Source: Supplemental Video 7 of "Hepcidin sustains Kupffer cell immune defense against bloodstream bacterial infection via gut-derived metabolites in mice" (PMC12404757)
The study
The authors use intravital confocal microscopy of the liver in living mice to ask whether hepcidin, the hormone that controls systemic iron, affects how Kupffer cells (resident liver macrophages) deal with bacteria in the bloodstream, and whether the gut microbiota is involved. They compare wild-type (WT) mice with hepcidin-1 knockout (Hamp1-/-) mice.

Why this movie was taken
It belongs to the fecal microbiota transplantation experiment. Recipients were pretreated with an antibiotic cocktail, given donor fecal microbiota by oral gavage for 10 days, then infected through the bloodstream with GFP-labelled E. coli. Labels read donor→recipient: Hamp1-/-→Hamp1-/- (top left), Hamp1-/-→WT (top right), WT→Hamp1-/- (bottom left), WT→WT (bottom right). Kupffer cells are blue, E. coli green. The printed clock runs from 00:00:00 to 00:25:00, probably h:min:s (25 min), though its units are not stated. No scale bar is visible.

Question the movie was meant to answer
Does the source of the transplanted microbiota affect how Kupffer cells capture circulating E. coli, in recipients of either genotype?

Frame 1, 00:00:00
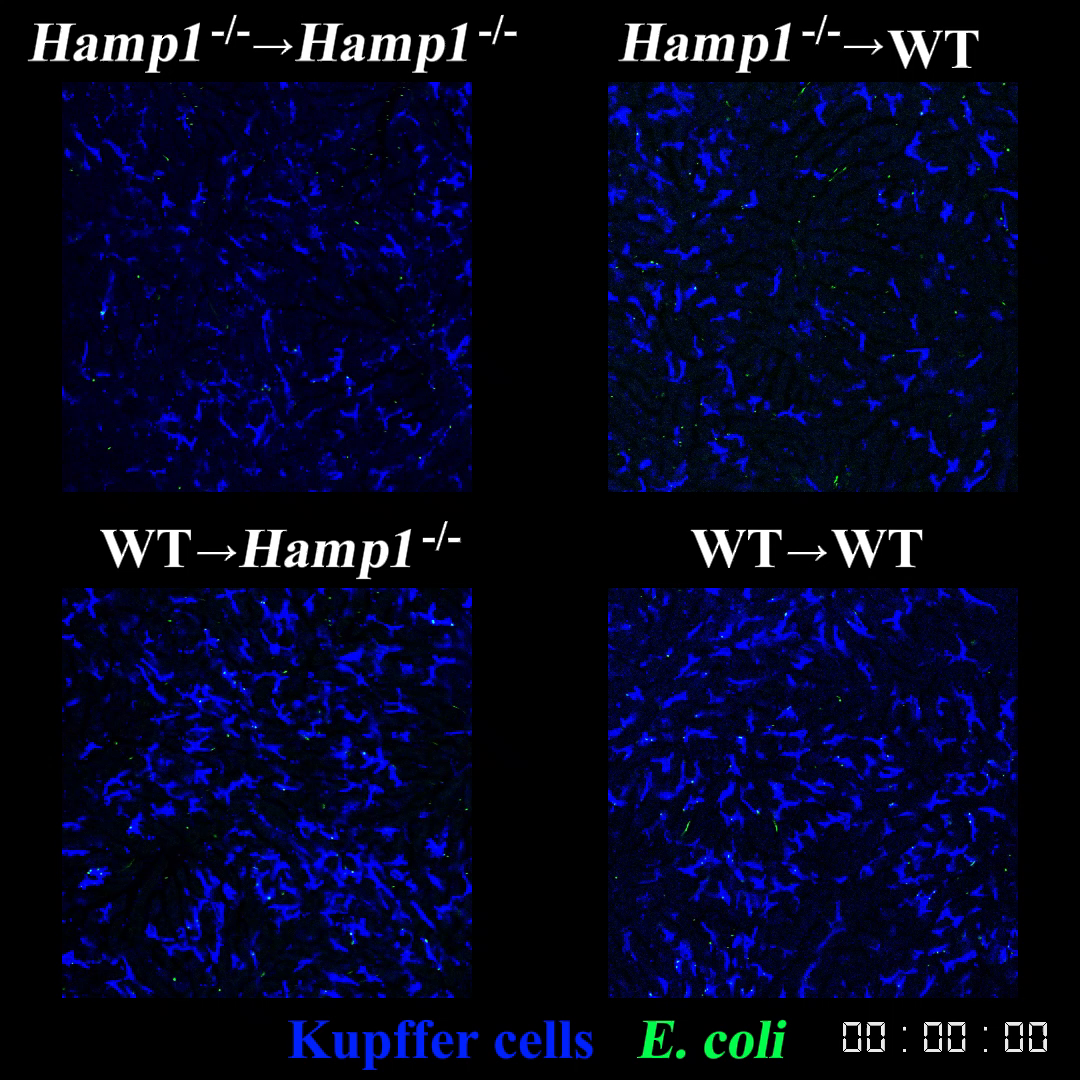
Kupffer cells sit inside the liver sinusoids, reaching their arms into slow-flowing, largely portal blood, where they can seize passing bacteria. In other work, capture relies on receptors such as CRIg; Gram-negative bacteria like E. coli depend more on being coated with complement C3, through receptors not yet fully defined (PMC13722319). Hepcidin normally degrades the iron exporter ferroportin, so macrophages in Hamp1-/- mice tend to lose iron. Crossing donor microbiota with recipient genotype asks whether a capture difference follows the gut community or the host's own lack of hepcidin.

At clock zero, E. coli have already reached the sinusoids in all four livers, and capture is already under way: about 60 GFP spots coincide with Kupffer cells in WT→WT, 40 in WT→Hamp1-/-, and only 10 to 16 in the two recipients of Hamp1-/- microbiota. Other spots lie apart as dots or short streaks, probably mostly bacteria carried by flow during the scan. No liver yet holds heavy clusters.

The Kupffer cells already differ. They cover about 10–11% of both fields with WT microbiota, in a denser, more branched network, but only 4–6% of both fields with Hamp1-/- microbiota, with many small fragments in the Hamp1-/- recipient. They also thin out where sinusoids converge, probably around central veins, so the part of the lobule sampled, imaging depth or labelling could contribute to this difference between single fields.

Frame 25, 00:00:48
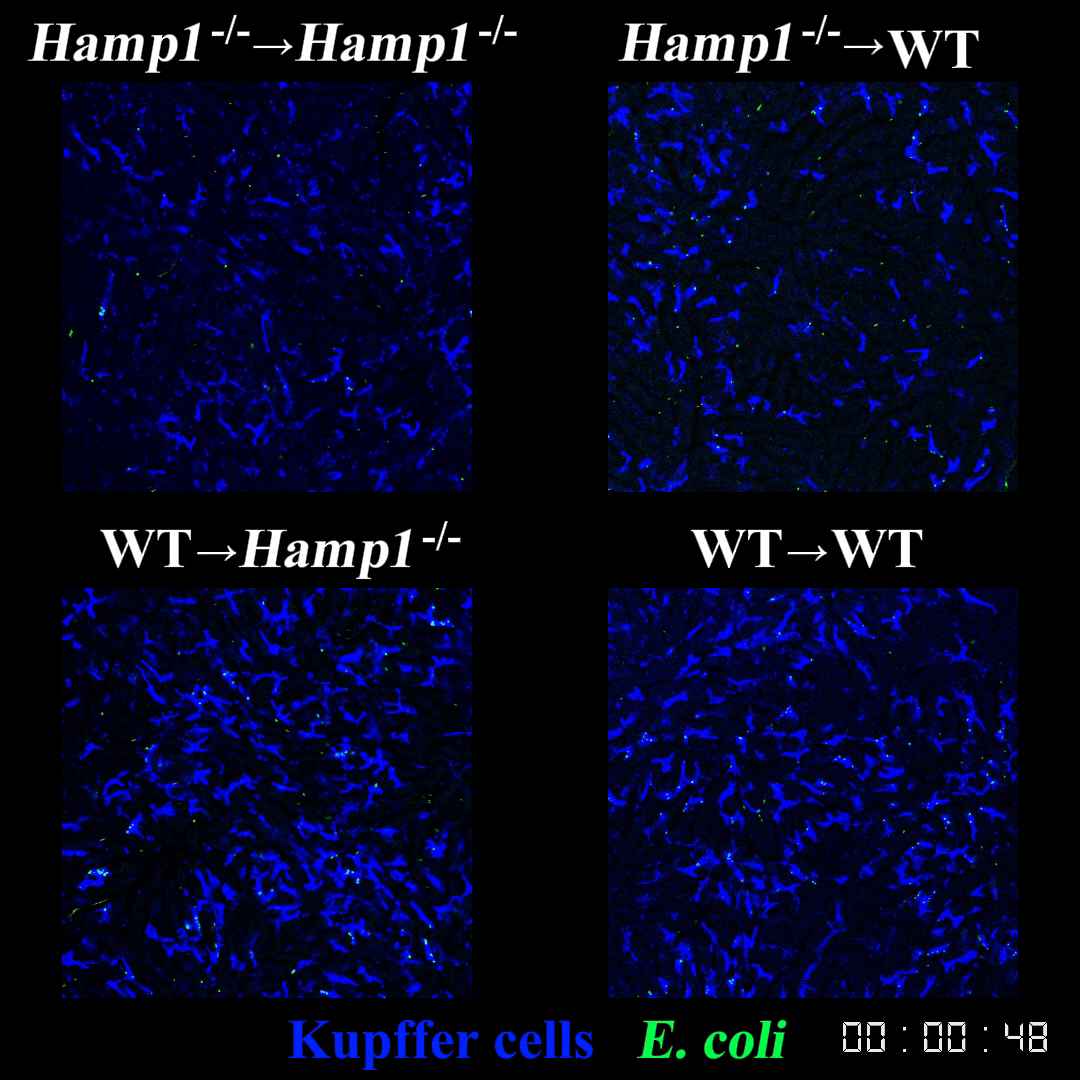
Kupffer cells are now pulling E. coli out of the flow in all four livers, within less than a minute. Spots on Kupffer cells stay put and multiply, while streaks in the open sinusoids appear and vanish, which marks them as bacteria still being carried by blood. The macrophages themselves barely move, so they work as fixed traps and flow delivers the prey. Binding this fast probably reflects receptor-mediated adhesion to the cell surface; these images cannot tell held bacteria from engulfed ones.

The catch is building most clearly in the two recipients of WT microbiota, including the Hamp1-/- one, where certain cells gather clusters of several bacteria. In the Hamp1-/-→Hamp1-/- liver, only a few cells do so; Hamp1-/-→WT gains scattered spots. Cells that fill first may sit where more bacteria arrive, or bind better. Because the WT-microbiota fields also contain more Kupffer cells, the early lead could reflect trap number rather than better capture per cell.

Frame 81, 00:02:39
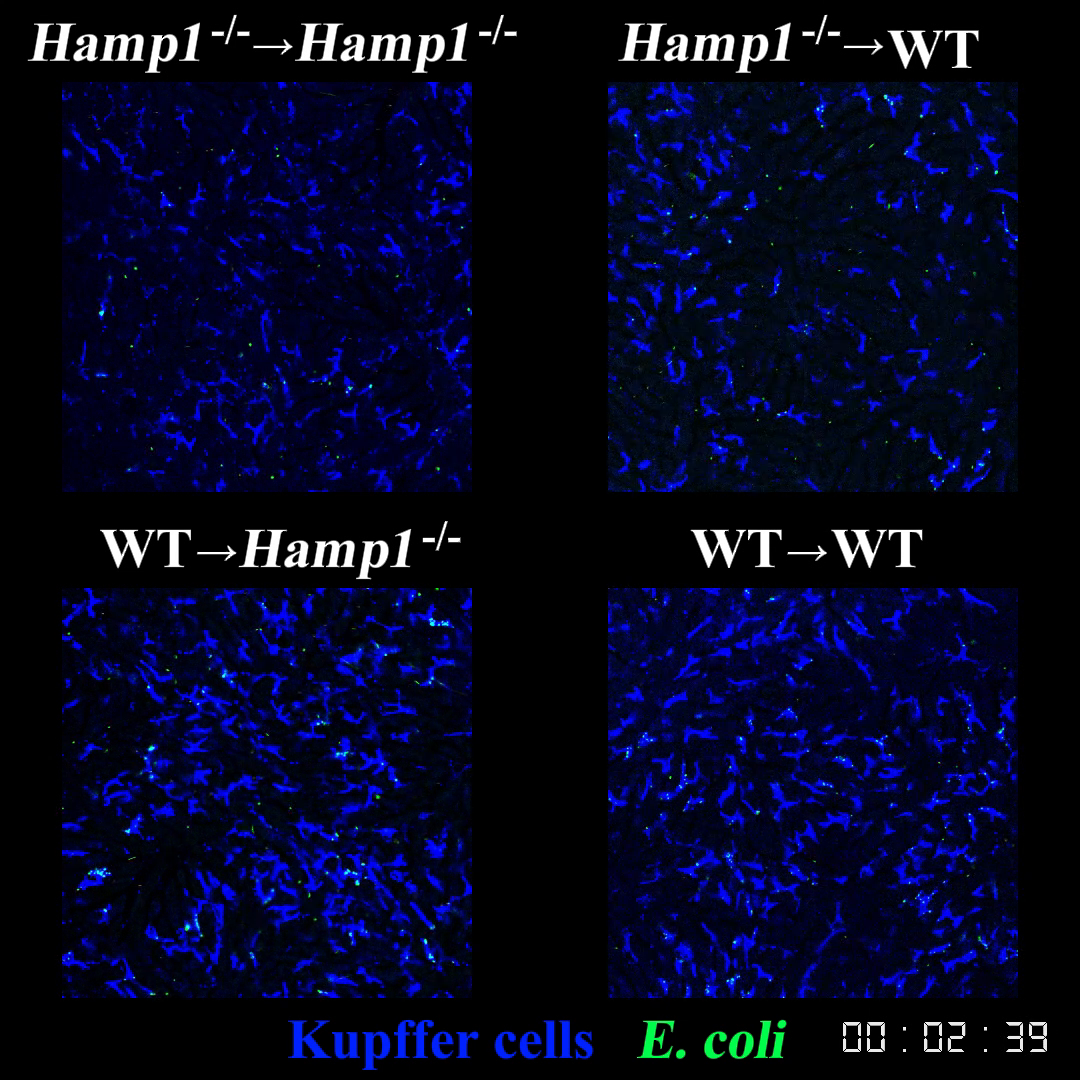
Kupffer cells are holding what they caught and adding to it, so bacterial load builds up cell by cell. Cells that already carried *E. coli* at 48 seconds now carry brighter, larger clusters in the same places, as expected if binding is firm and flow keeps delivering prey to the same traps. Loose dots and streaks between cells show that bacteria are still arriving in all four livers, so supply has not run out.

The WT→*Hamp1*-/- liver now has the heaviest clusters, while WT→WT spreads its catch over many cells. A recipient without hepcidin can therefore capture well when given WT microbiota. *Hamp1*-/-→WT is catching up: cells in its denser peripheral patches now hold several bacteria each, while its sparse centre stays nearly empty. That pattern fits trap density or upstream position in the sinusoids. *Hamp1*-/-→*Hamp1*-/- gains least, still on a few cells, and its low cell number remains a possible explanation.

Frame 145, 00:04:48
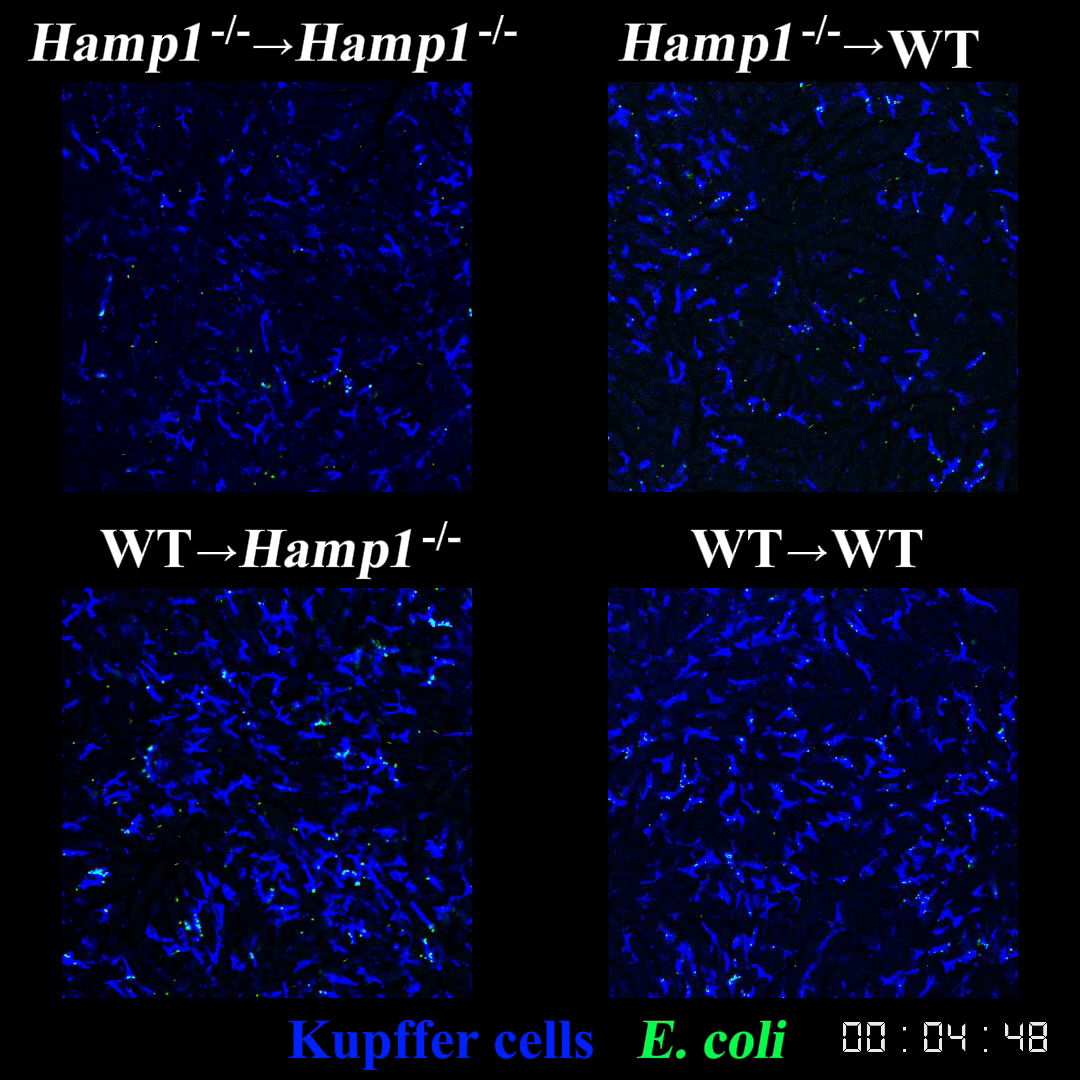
Capture now runs at different speeds. WT→*Hamp1*-/- Kupffer cells keep gathering, and the GFP fixed in that field rises by nearly half in about two minutes, some of it as spots that were separate at 2:39 running together into bright patches. More bacteria packing onto one cell would do this, as would bacteria being drawn inward into phagosomes; resolution does not separate these. WT→WT keeps its catch spread over many cells and gains less than a tenth, perhaps because fewer bacteria are still arriving: it shows about 5 loose bacteria per scan away from Kupffer cells, against about 15 in WT→*Hamp1*-/-, where streaks show that delivery continues.

*Hamp1*-/-→WT also keeps catching, adding about a third to a small load, in its denser patches and now on cells in its sparse centre. *Hamp1*-/-→*Hamp1*-/- gains little and still relies on a handful of cells. In that liver, several bacteria lie in the same places at both times without an obvious Kupffer cell beneath them, so not every off-cell spot is circulating. These may be stuck to sinusoidal endothelium, or held by Kupffer cells that are dim or out of focus.

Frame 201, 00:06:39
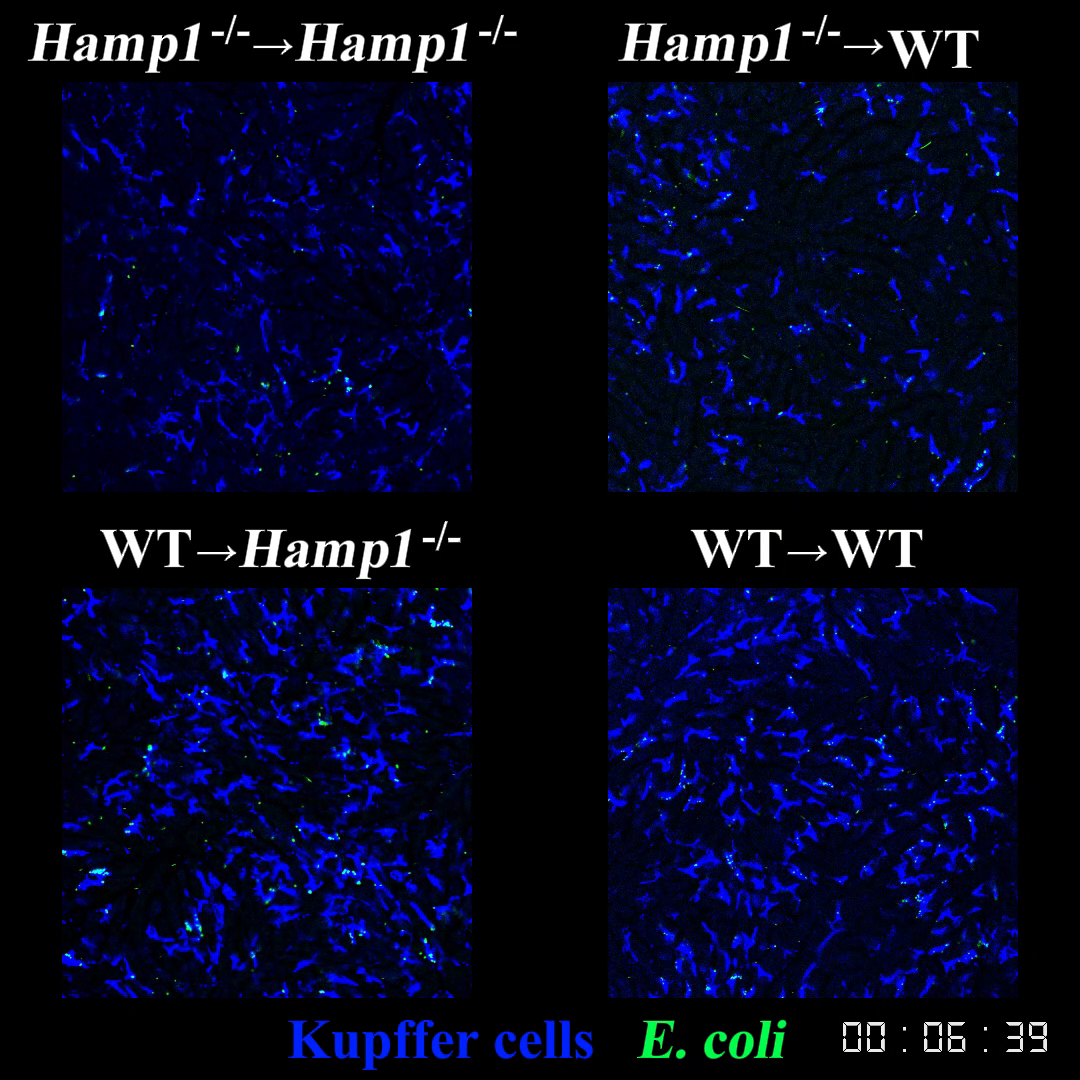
Kupffer cells are adding slowly: over nearly two minutes, bound load rises by roughly a tenth in each liver. Holding differs between cells. In both *Hamp1*-/- recipients nearly every bacterium on a Kupffer cell stays where it was. In both WT recipients, about one in eight leaves its place on a cell that itself stays put, while new ones land, so the catch there turns over under a steady total. Slipping along the cell, detaching, or being moved out of focus would all do this. GFP fading inside the cell is another possibility, and the noisier images of these two fields may exaggerate it. The large clusters stay bright.

Bacteria are still circulating. In WT→*Hamp1*-/-, streaks briefly trace curved vessels through the cell-poor area, then vanish, and *Hamp1*-/-→WT shows streaks in and around its sparse centre. These bacteria probably pass where few Kupffer cells intercept them. An exhausted supply therefore cannot fully explain the slowdown in these two livers; occupied binding sites or a remaining population that binds poorly are possible. WT→WT shows few loose bacteria, which fits a smaller remaining supply there.

In *Hamp1*-/-→*Hamp1*-/-, some off-cell bacteria stay put while others near the field's edge change position, so that group mixes stuck and mobile bacteria.

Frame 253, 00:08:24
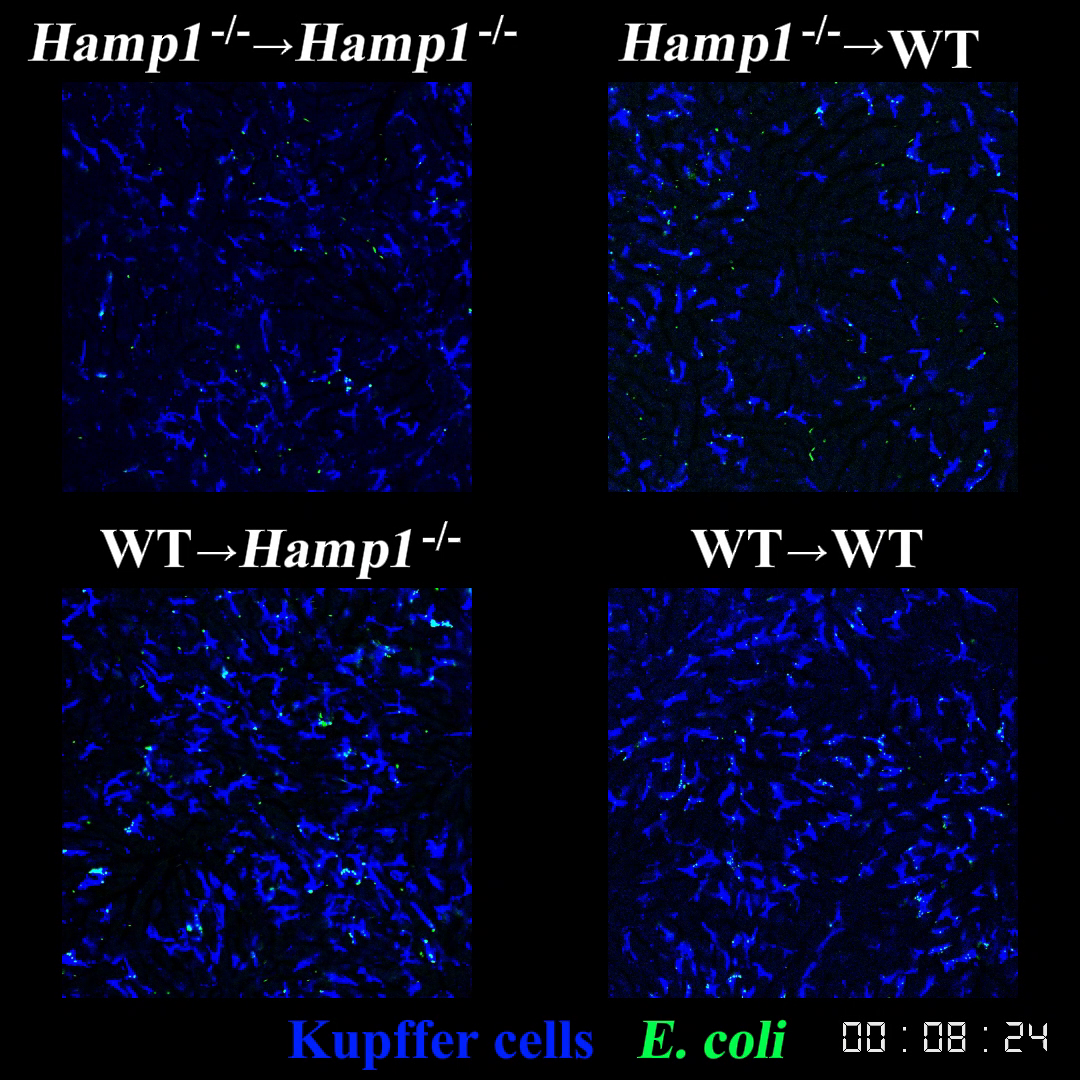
Kupffer cells are in a near-steady phase, adding little over another 105 seconds. In WT→*Hamp1*-/-, the large clusters neither spread nor disperse, so firm retention does not require hepcidin in the recipient, at least over these minutes. WT→WT holds its total by replacement: about one in seven of its bright cell-bound bacteria goes or shifts, and a similar number appears on cells elsewhere. Small loads of one or two bacteria are therefore less settled than they look in a single view. *Hamp1*-/-→*Hamp1*-/- gains a few fixed bacteria, some on cells and some off.

Bacteria are still passing by without building the load much. Streaks come and go between cells in WT→*Hamp1*-/-, and its cell-poor area holds few loose bacteria by the end. In *Hamp1*-/-→WT, a group of short streaks appears in a sparse region, and *Hamp1*-/-→*Hamp1*-/- shows new ones near its centre. Probably these bacteria are travelling through sinusoids with few traps, although poor binding could also let them pass. In *Hamp1*-/-→*Hamp1*-/-, some off-cell bacteria remain while others have gone, so part of that group was probably held only loosely or temporarily.

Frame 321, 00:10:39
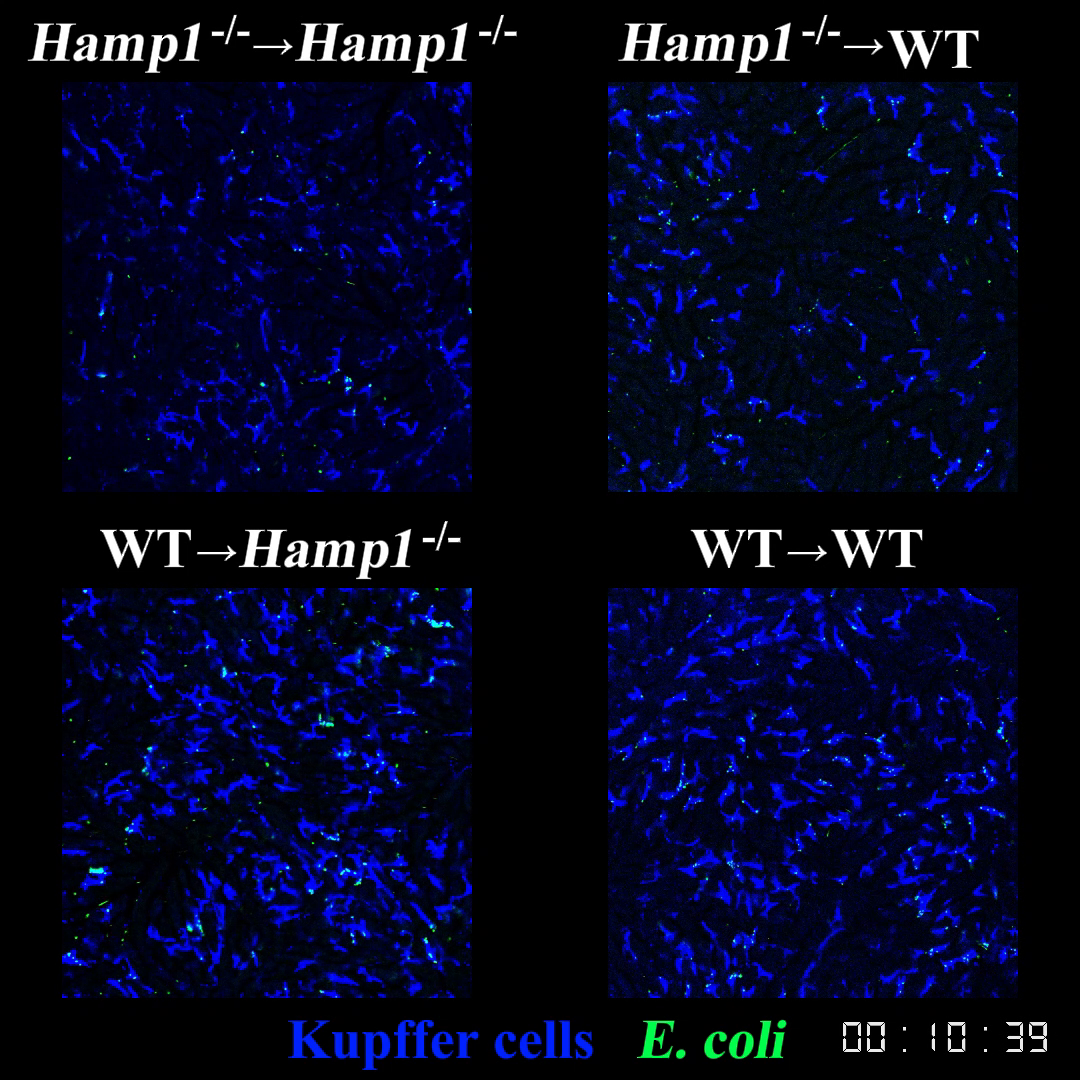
Kupffer cells pick up speed again: over 135 seconds, bound load rises by about 15% in WT→*Hamp1*-/-, WT→WT and *Hamp1*-/-→WT, and by less than a tenth in *Hamp1*-/-→*Hamp1*-/-. In WT→*Hamp1*-/- most of the new bacteria settle on cells beyond the large clusters, so traps that were empty can still bind. WT→WT again replaces part of its catch as it grows, and few loose bacteria appear between its cells.

In WT→*Hamp1*-/-, streaks repeatedly cross the cell-poor area along different paths and then vanish. The vessels there converge, which supports a central vein draining blood that has already passed the traps. *Hamp1*-/-→WT loses its earlier group of streaks, and a long, thin one now crosses its sparse region, as expected from a bacterium carried along a vessel during the scan.

Mouse blood recirculates within seconds, so bacteria still free at ten minutes have probably passed through the liver many times. They are caught with low probability per pass rather than never. *Hamp1*-/-→*Hamp1*-/- still has few loaded cells, though more than before; some off-cell bacteria have left and others remain.

